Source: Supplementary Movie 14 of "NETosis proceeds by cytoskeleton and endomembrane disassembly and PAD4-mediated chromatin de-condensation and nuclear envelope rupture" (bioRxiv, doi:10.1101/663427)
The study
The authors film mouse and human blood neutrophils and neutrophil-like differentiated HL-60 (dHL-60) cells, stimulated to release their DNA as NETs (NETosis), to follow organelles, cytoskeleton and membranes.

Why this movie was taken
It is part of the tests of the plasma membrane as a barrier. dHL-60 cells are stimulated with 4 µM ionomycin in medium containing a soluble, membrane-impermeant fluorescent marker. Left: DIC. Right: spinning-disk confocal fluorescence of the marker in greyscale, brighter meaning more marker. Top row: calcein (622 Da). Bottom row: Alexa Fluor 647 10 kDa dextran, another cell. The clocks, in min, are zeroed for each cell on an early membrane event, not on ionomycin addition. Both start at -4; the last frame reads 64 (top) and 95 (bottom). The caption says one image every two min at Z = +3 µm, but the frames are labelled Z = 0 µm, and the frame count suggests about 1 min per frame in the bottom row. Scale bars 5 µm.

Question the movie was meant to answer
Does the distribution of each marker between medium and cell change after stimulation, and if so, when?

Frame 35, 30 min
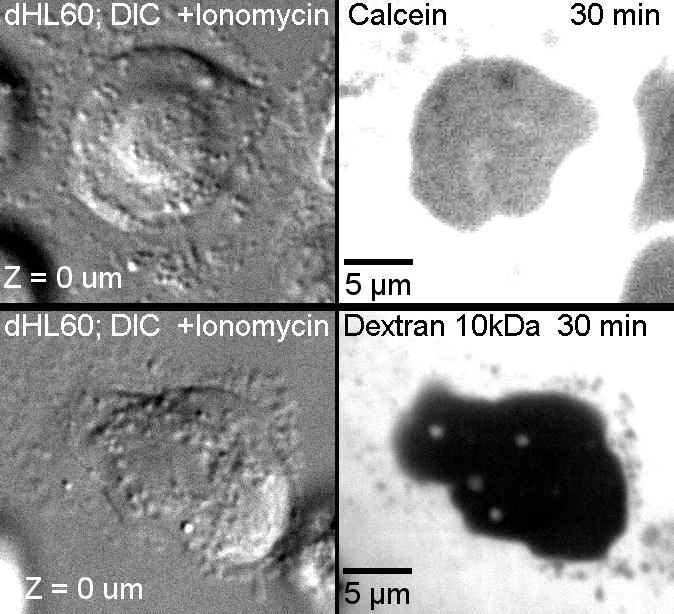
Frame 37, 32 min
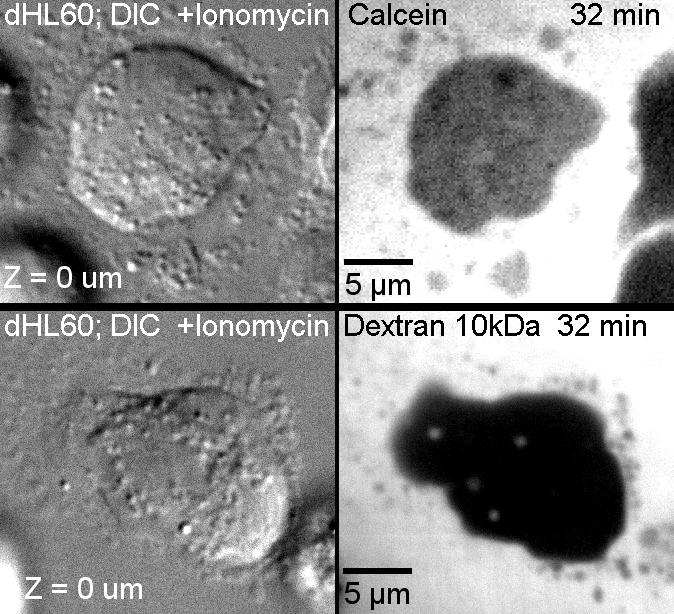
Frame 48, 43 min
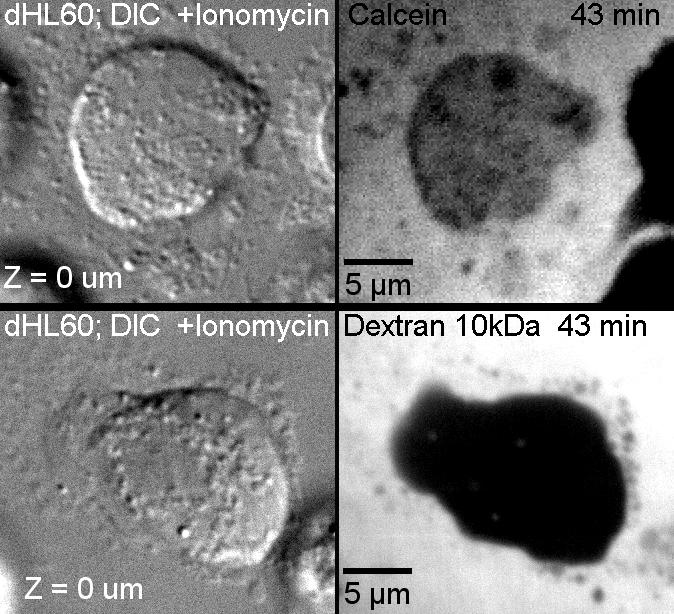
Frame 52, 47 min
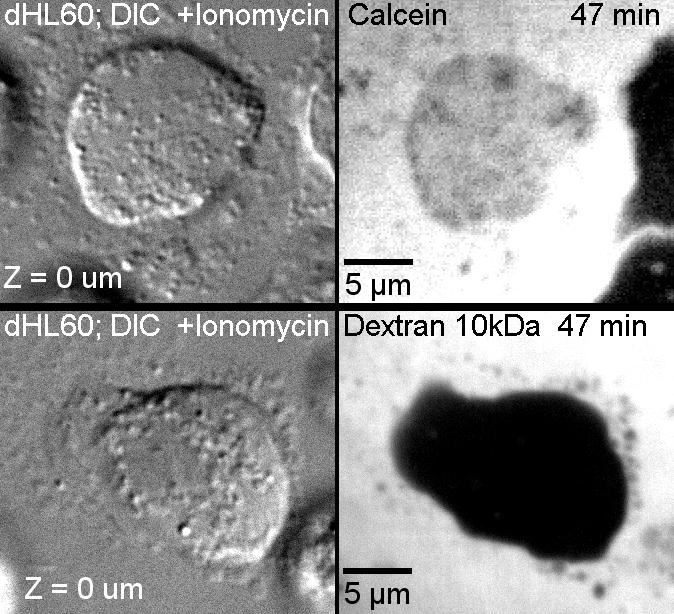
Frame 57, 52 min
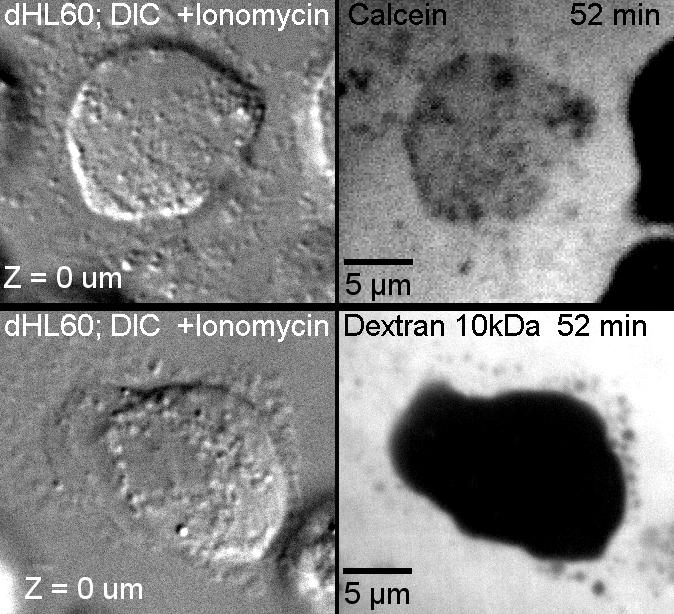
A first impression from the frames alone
Calcein filling looks like one fixed, very small permeability kept for over 30 minutes. Frames and notes: entry starts at 26-27 min and reaches about half the medium level at 36 min, three-quarters at 47 and nearly nine-tenths at 61-64. Inference: this is close to a single exponential with a half-time near 10 min, as if the openings formed once and then neither grew nor were repaired. For a cell of several hundred femtolitres and an assumed small-dye diffusion coefficient of a few hundred µm²/s, the implied conductance is only about 1 µm³/s. A few nanometre-scale pores could carry that, whereas one permanently open gasdermin-sized pore (about 20 nm wide) would carry more. The pores would then be narrower, mostly closed, or constantly removed by repair. These are order-of-magnitude estimates.

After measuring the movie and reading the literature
One dying cell fills with dye at steady leakiness
In one of three measured neutrophil-type cells preparing to release their DNA, a small dye leaks in as expected for a membrane whose leakiness switches on once and stays roughly steady for about 20 minutes; in the other two the leak appears to grow as the cell fills, so a fixed leak is not a general rule.

The claim as general needs a late second dye, many raw curves, measured volume and a repair block; none can be done here, and the comparison that could be done came out against it. Of three calcein-filling cells that I could measure, one fits a constant leak and two do not.

When a neutrophil-like cell heads towards NET release, its membrane first lets in small molecules. In the main calcein cell the dye enters the whole body evenly. Because the movie's contrast changes frame by frame and clips, I rescaled usable frames between a sealed neighbour and medium. Entry begins at 26 min and follows one exponential, 0.087±0.005 per min, half-time 8 min, better than a leak growing from zero or a constant influx. The authors plot the same cell in Fig. 4C, apparently mislabelled as dextran; reading it by hand gives 0.090±0.004 per min. Moving the zero level barely changes the rate. So the observation holds in this cell.

"Fixed for over 30 minutes" is too strong. If the cell fills to 0.95-1.0 of the medium, the leak drifted by no more than about 3 % per min; if the final level is free, a leak shrinking by 10 % per min, as in partial repair, is allowed. By 47 min the cell is about 80 % full, so about 20 min are tested. My values also jump between 32 and 34 min, near nuclear rupture, which Fig. 4C does not show.

Taken to fill to the medium level, the neighbouring dHL-60 cell starts near 55 min with a leak growing about 26 % per min, and fills several times faster on average; its zero is interpolated. The human neutrophil of Movie 15 has a leak growing about 4 % per min, although near-constant influx describes it better still. Stills of mouse neutrophils fill largely within 4-6 min.

The conductance is an order of magnitude only: 0.6-1.2 µm³/s for assumed volumes, against about 3.5 for one open 10 nm radius pore. What the pores are is untested. Gasdermin D pores flicker (PMC8748731), but in inflammasome-activated neutrophils they do not reach the plasma membrane (PMC7200749).

The paper plots the curve, reports entry times and draws a gapped membrane. Exponential filling through a constant leak is ordinary physics. What remains new is small: a rate for one cell, a rough ceiling on its conductance, and a hint that cells differ in how their leak develops.

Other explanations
1) Opening then partial repair, mimicked by a lower plateau. For: with free plateau a leak shrinking up to 10 %/min is allowed; a fixed-plateau fit with drift gives -1.4±0.7 %/min, no better by AIC; the published raw ratio flattens at 0.93. Against: local plateau is 0.97, and no background subtraction is described for that ratio. Likelihood 0.25.
2) Leak growing through filling. For: 2 of 2 other cells, neighbour +26±4 %/min and human neutrophil +4.4±0.2 %/min with plateau 1; the paper's 'progressive increase'. Against in this cell: drift is not positive. Likelihood 0.05 here; a short ramp of about 5 min at onset is not excluded. Caveat: the neutrophil curve is described even better by near-constant influx (AIC -280 to -292), and the neighbour's zero level was interpolated from the main cell's curve.
3) Display scaling makes the curve. Against: the authors' own plot gives the same k. Likelihood 0.05.
4) Pore state (few narrow pores, or wide pores mostly closed): not decidable from calcein. In the human neutrophil the dextran/calcein rate ratio is roughly 0.08-0.26 before 100 min, against 0.18 calculated for 10 nm radius and 0.04 for 4 nm; bleed-through and out-of-focus light are not excluded, and it is another cell type.

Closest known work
Nearest: source preprint 10.1101/663427 (opened). Same cell and same curve; what is left as new is only a rate constant, a rough conductance and the comparison of shapes between 3 cells.
PMC5682879 (opened): single pyroptotic macrophages take up larger nucleic-acid dyes more slowly, before lysis. Same: size-dependent single-cell dye entry. Differs: macrophages; DNA-binding dyes, not equilibration.
PMC8748731 (opened): gasdermin D pores of about 21 nm open and close, open probability about 0.2 in bilayers, tens of seconds. Same: could give a small average conductance. Differs: not neutrophils, no dye filling.
PMC7200749 (opened): in NLRP3-activated neutrophils gasdermin D does not form plasma membrane pores. Same: warns against assuming gasdermin. Differs: other stimulus.
PMC10681899 and PMC12501301 (abstracts only): transient gasdermin pores in neutrophils; ALIX-dependent removal of pores. Differ: no calcein filling in NETosis.

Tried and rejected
Extrapolating black level from the medium gradient: gave a slowing at 38 min and a late rise, tied to frames with no visible zero. Raw-ratio k with Fig. 4C plateau at 1.0: invalid without background subtraction. Treating the neighbours as permanently sealed: the lower-right one fills from about 55-56 min, so it is no zero after that. Describing the neighbour by one rate (0.28-0.47 /min): kept only as an average, because a constant leak fits it poorly. Area after 36 min: segmentation merged with background. Fast neighbour in Movie 15 (about 92 min): not separable from movement.

